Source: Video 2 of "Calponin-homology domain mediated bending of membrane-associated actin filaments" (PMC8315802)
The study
The authors rebuild a minimal actin system from purified proteins, without cells. A histidine-tagged N-terminal fragment of the fission yeast IQGAP protein Rng2 (residues 1-189, containing the actin-binding calponin-homology domain) is attached to nickel-chelating lipids in a fluid supported lipid bilayer on glass. They test how actin filaments interact with this membrane-anchored fragment.

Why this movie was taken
It follows one filament at close range as it arrives on the bilayer. Actin from rabbit muscle, polymerised beforehand, is labelled with Alexa488 and appears bright on a dark background; the Rng2 fragment and the lipids are not labelled. The caption mentions no other actin-binding protein. Imaging is by TIRF microscopy, which shows only fluorescence very close to the glass, so actin still in solution is mostly unseen. There is a single panel; the printed clock runs from 0 to 20 s, with about 41 distinct images (roughly 0.5 s apart, worked out from these numbers). Scale bar 1 µm.

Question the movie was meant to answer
How does an individual actin filament behave over time, and how does it lie on the membrane, when it meets the anchored Rng2 fragment?

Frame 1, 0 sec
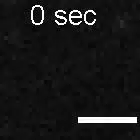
The system is a stripped-down version of the link between actin and the membrane in a dividing fission yeast cell, where the IQGAP protein Rng2 helps build the contractile ring. Here only Rng2's first 189 residues remain, with the calponin-homology domain that binds the side of actin filaments. Their histidine tags hold them on nickel-chelating lipids, and because the bilayer is fluid, the anchored fragments should be able to diffuse within its plane. Filaments polymerised beforehand wander in the solution above. One that touches the membrane can be caught by a first few fragments, then by more along its length, each weak bond adding to a firm hold.

A free actin filament is stiff, with a persistence length of about 10 µm, so over a micron or so thermal motion should bend it only slightly. The experiment asks whether binding to this anchored fragment leaves that shape alone or changes it, and how landing proceeds.

At 0 s no filament has landed: the field holds only faint, unstructured background, with no linear actin signal. The membrane is presumably already coated with Rng2 fragment, which is unlabelled, and any filament still in solution lies beyond the thin layer that TIRF excites.

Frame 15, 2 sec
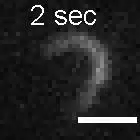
Within two seconds a filament lands and is bent into a hook, far outside its usual thermal shape. A short stretch enters the TIRF layer first. Within about half a second a nearly straight filament lies there, too fast for polymerisation, so probably more of an existing filament is coming down and binding Rng2 fragments. The end near first contact stays roughly in place while the rest sweeps round to one side. The curve begins near that end and moves outward, the far part staying straighter until last, as if binding zips along the filament.

The arc's radius is roughly 0.6 µm over about 2 µm of filament, which would cost some 30 kT, so a chance fluctuation is unlikely. No motor is mentioned; the energy probably comes from many Rng2–actin bonds that favour a curved filament. The dimmer far end may not yet be fully down. Whether the hook lasts will test this against a transient landing motion.

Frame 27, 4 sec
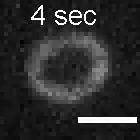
The filament curls all the way round into a ring, so the hook was a stage in ring formation, not a passing landing motion. Its landed end stays nearly in place while the free part sweeps round in the same sense. At about 3 s the dim, straighter tip still points outside the landed end; by the end of the fourth second it has been drawn in and the ring looks closed. Whether the ends meet, overlap or leave a small gap is below the optical resolution, and any further filament still in solution would not be seen.

The visible contour grows from about 2 to 3.2 µm in two seconds. Elongation would need over 200 subunits per second, so more existing filament is probably binding Rng2 fragments.

The ring is oval, with a mean radius near 0.51 µm, costing roughly 60 kT of bending. Steady curling in one direction suggests that each newly bound stretch adds the same bias, perhaps because fragments bind asymmetrically around the helical filament. One filament cannot establish a preferred handedness.

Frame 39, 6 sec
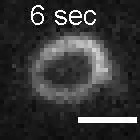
The filament keeps curling past one full turn and lays a second turn over the first, so more of it was probably still in solution, beyond the TIRF layer. By 5 s the stretch of ring beside the first-landed end brightens, and the brighter arc then lengthens in the same sense as the first turn, covering about 1.3 µm by the end of the interval. Its signal is roughly double what that stretch gave before, as expected for two actin layers side by side, and a faint tail now points outward ahead of it, probably the part still landing. A second filament joining the ring is possible, but the advancing front and trailing tail favour one filament about 4.5–5 µm long.

As the second turn starts, the ring flattens on that side and tightens by about 6%, its mean radius falling from 0.51 to 0.48 µm. The part still one layer thick also bends a little more sharply, so the change is probably not just a new turn lying inside the old one. Curling therefore does not depend on the two ends joining, and the bound first turn can still be reshaped, perhaps because Rng2 fragments are free to move in the fluid bilayer while more of them bind. The first turn may also guide the second.

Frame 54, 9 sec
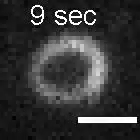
The filament draws in the free piece that was visible, and curling slows almost to a stop. The tail that pointed outward at 6 s is still faintly visible through the next second, then swings in against the ring, and the corner where it left the ring rounds off. The double-layered arc gains only about 0.3 µm in nearly three seconds, compared with about 1.3 µm in the two seconds before. Either little filament remains to bind, or the next part is still held up in solution, where TIRF cannot show it.

The rest of the ring keeps its single-layer signal, so the second turn stays partial, with about 5 µm of filament down. A small stub at the end of the brighter arc shows that the leading part is not yet fully aligned.

The ring's mean radius holds near 0.48 µm while its outline becomes rounder, as if the bound filament evens out its bend once little new actin is arriving. The curvature therefore looks like a stable bound state, probably maintained by the many Rng2 contacts, since an unrestrained filament this stiff should spring open almost at once.

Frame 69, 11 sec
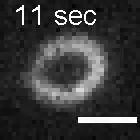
The filament resumes curling and winds most of the way through a second turn, so the lull at 9 s was not the end of the filament: more was still off the membrane. The stub seen then was probably the base of this piece. The double-layered arc advances from there in the same rotational sense, slowly at first and then faster, adding about 0.9 µm in two and a half seconds. The stretch behind it stays bright, favouring added actin over simple rotation of the ring.

That brings the bound length to about 5.5 µm. Elongation would need well over 100 subunits per second, so delivery of existing filament remains likelier. The uneven pace suggests uneven zipping, perhaps because the free part has to swing down before Rng2 fragments can capture it.

A faint outward bump now sits just ahead of the front, possibly the next unbound tail, though it could be noise. As winding speeds up, the mean radius slips from about 0.48 to 0.46 µm, so the ring tightens slightly again while filament is being added.

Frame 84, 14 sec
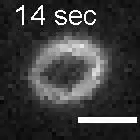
The filament completes its second turn by about 12 s and starts a third. It probably draws in the piece that projected outward at 11 s: the bump is lost by 12 s, and the weak sector beside it fills in over the same half second, leaving two layers of actin signal around the whole circumference. This supports the bump being an unbound tail rather than noise.

Added signal then pauses for about a second. From 13 s the sector where the second turn had begun brightens again, and by 14 s the extra signal covers about 1 µm, advancing in the same rotational sense. The increment resembles that of a single layer in part of the arc, so a third layer is the likeliest reading, and the bound length is about 6.5–7 µm. Filament delivery thus comes in bursts separated by lulls, as expected if the free part must drop close enough for Rng2 fragments to catch it.

As the third layer extends, the ring becomes more oval and its mean radius falls slightly, from about 0.46 to 0.45 µm. The ring has tightened a little with each spell of winding, so the curvature of bound actin is not completely fixed when it first lands.

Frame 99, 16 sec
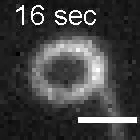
The filament continues its third turn, and a long stretch of it is still off the ring. The third-layer arc seen at 14 s persists through every later image and spreads about half a micron in the same rotational sense, mostly in the first second. A faint stub appears ahead of it by 15 s and then fades. At 16 s a dim tail leaves the arc's leading end roughly along the tangent and runs about 0.9 µm, out of the field, bringing the filament to at least 7.5 µm.

The tail appears within about half a second, so it is probably existing filament dropping into the TIRF layer. A second filament landing there is possible, but its position and direction fit one continuous filament. The tail is nearly straight while the attached turns hold a mean radius near 0.45 µm. That is what would be expected if Rng2 binding, rather than intrinsic filament shape, imposes the curvature, but a tail held at its far end would also look straight.

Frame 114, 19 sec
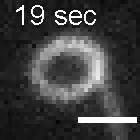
The filament stops curling for these three seconds: its third turn stalls, while the straight tail persists at the edge of the ring. The tail leaves the ring at nearly the same place throughout and still runs out of the field. The third-layer arc does not clearly lengthen; its changes are no larger than the flicker. The filament therefore stays at 7.5 µm or more, and the ring does not visibly slide round or unwind.

The pause resembles the one near 9 s, but this time a long free piece is visible, so lack of filament cannot explain it. The far part may be caught on the membrane beyond the field, or still held up in solution, so that it cannot swing round. The tail gives only about half to two-thirds of the signal of a single bound turn and shifts slightly sideways, which suggests loose or no binding but does not prove it. If it is bound, contact alone would not guarantee curvature.

The attached turns keep a mean radius near 0.45 µm and no longer tighten, so the curvature is stable without further winding, and tightening has stopped along with the supply of filament.

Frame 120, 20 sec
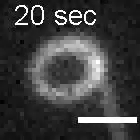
The filament remains stalled, with no visible curling in this last second. The third-layer arc changes only within its flicker, and the tail leaves the ring at the same place and still runs out of the field. Because the tail stays visible over almost a micron, losing little of its signal outward, it probably lies at a shallow angle to the membrane, within the TIRF layer. Its dimness still suggests that few Rng2 fragments hold it. Closeness to the membrane therefore does not seem to guarantee curling; the far part may be caught outside the field, so that it cannot swing inward.

The attached turns keep a mean radius near 0.45 µm to the end, about 15 s after the first turn closed. With no motor or other actin-binding protein mentioned, many anchored Rng2 contacts probably sustain this bend. The movie cannot show how they do so: the fragments are unlabelled, and there is no comparison surface without them.

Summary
The histidine-tagged Rng2 fragments, anchored to a fluid bilayer, can hold an actin filament through many bonds along its side. At 0 s no filament is down. By 2 s one lands and bends into a hook, and during the fourth second it closes into a ring of about 0.51 µm radius. It then keeps curling in the same sense, in bursts. A second turn starts by 5 s, nearly stops around 7–9 s, resumes, and is complete by about 12 s. A third turn begins at about 13 s and stalls by 15–16 s, with a nearly straight tail running out of the field until 20 s. While it winds, the ring tightens by about 12%, to 0.45 µm, and stops tightening when winding stops.

The actin added to the ring is probably existing filament coming down from solution, because polymerisation could hardly be that fast; the filament is at least 7.5 µm long. Each turn costs about 60–70 kT of bending, but only about 0.05–0.07 kT per actin subunit, so a small bias in many weak Rng2 bonds could pay for it without a motor.

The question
The movie clearly shows how this filament behaves: it curls progressively as it lands and lies as a stable, multi-turn ring, with a straight free end. The frames from 2 to 4 s show the bending and closure, those from 5 to 16 s the further turns in one sense, and those from 16 to 20 s the persistent ring and stalled tail.

It answers the wider question only partly. One filament cannot show how common this is; in the study's wide-field movie many filaments lie only gently curved, with some hooks and few closed rings. The unlabelled fragments and the lack of a comparison surface mean that Rng2 is the probable cause of the bend, not a demonstrated one.

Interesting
1. The filament curls in one sense for more than two turns. In the study's movie with labelled plus ends, both filaments curl anticlockwise, as imaged, when followed from the plus end. This one curls clockwise from its first-landed end, so under the same rule it landed minus end first; two examples do not prove a rule. Sparse Rng2 CH-domain binding tightens the helix of muscle actin by about 5% and introduces kinks (PMC9610768), so a link between twist and bend is a plausible guess. Score many filaments with one end marked.

2. The ring tightens in steps, as the second turn starts, as winding resumes near 10–11 s, and as the third turn extends at 14 s. The total is about one camera pixel, but the fitted radius falls consistently. More Rng2 contacts or crowding between turns may bend it further; I am unsure which. Vary fragment density and compare single-turn with multi-turn rings.

3. Winding pauses, and the tail stays straight near the membrane at 16–20 s. Its far part may be caught elsewhere, or too few fragments may hold it; I am unsure which. Use a wider field and labelled Rng2, and cut the tail with a laser: resumed curling would support the tail being caught.

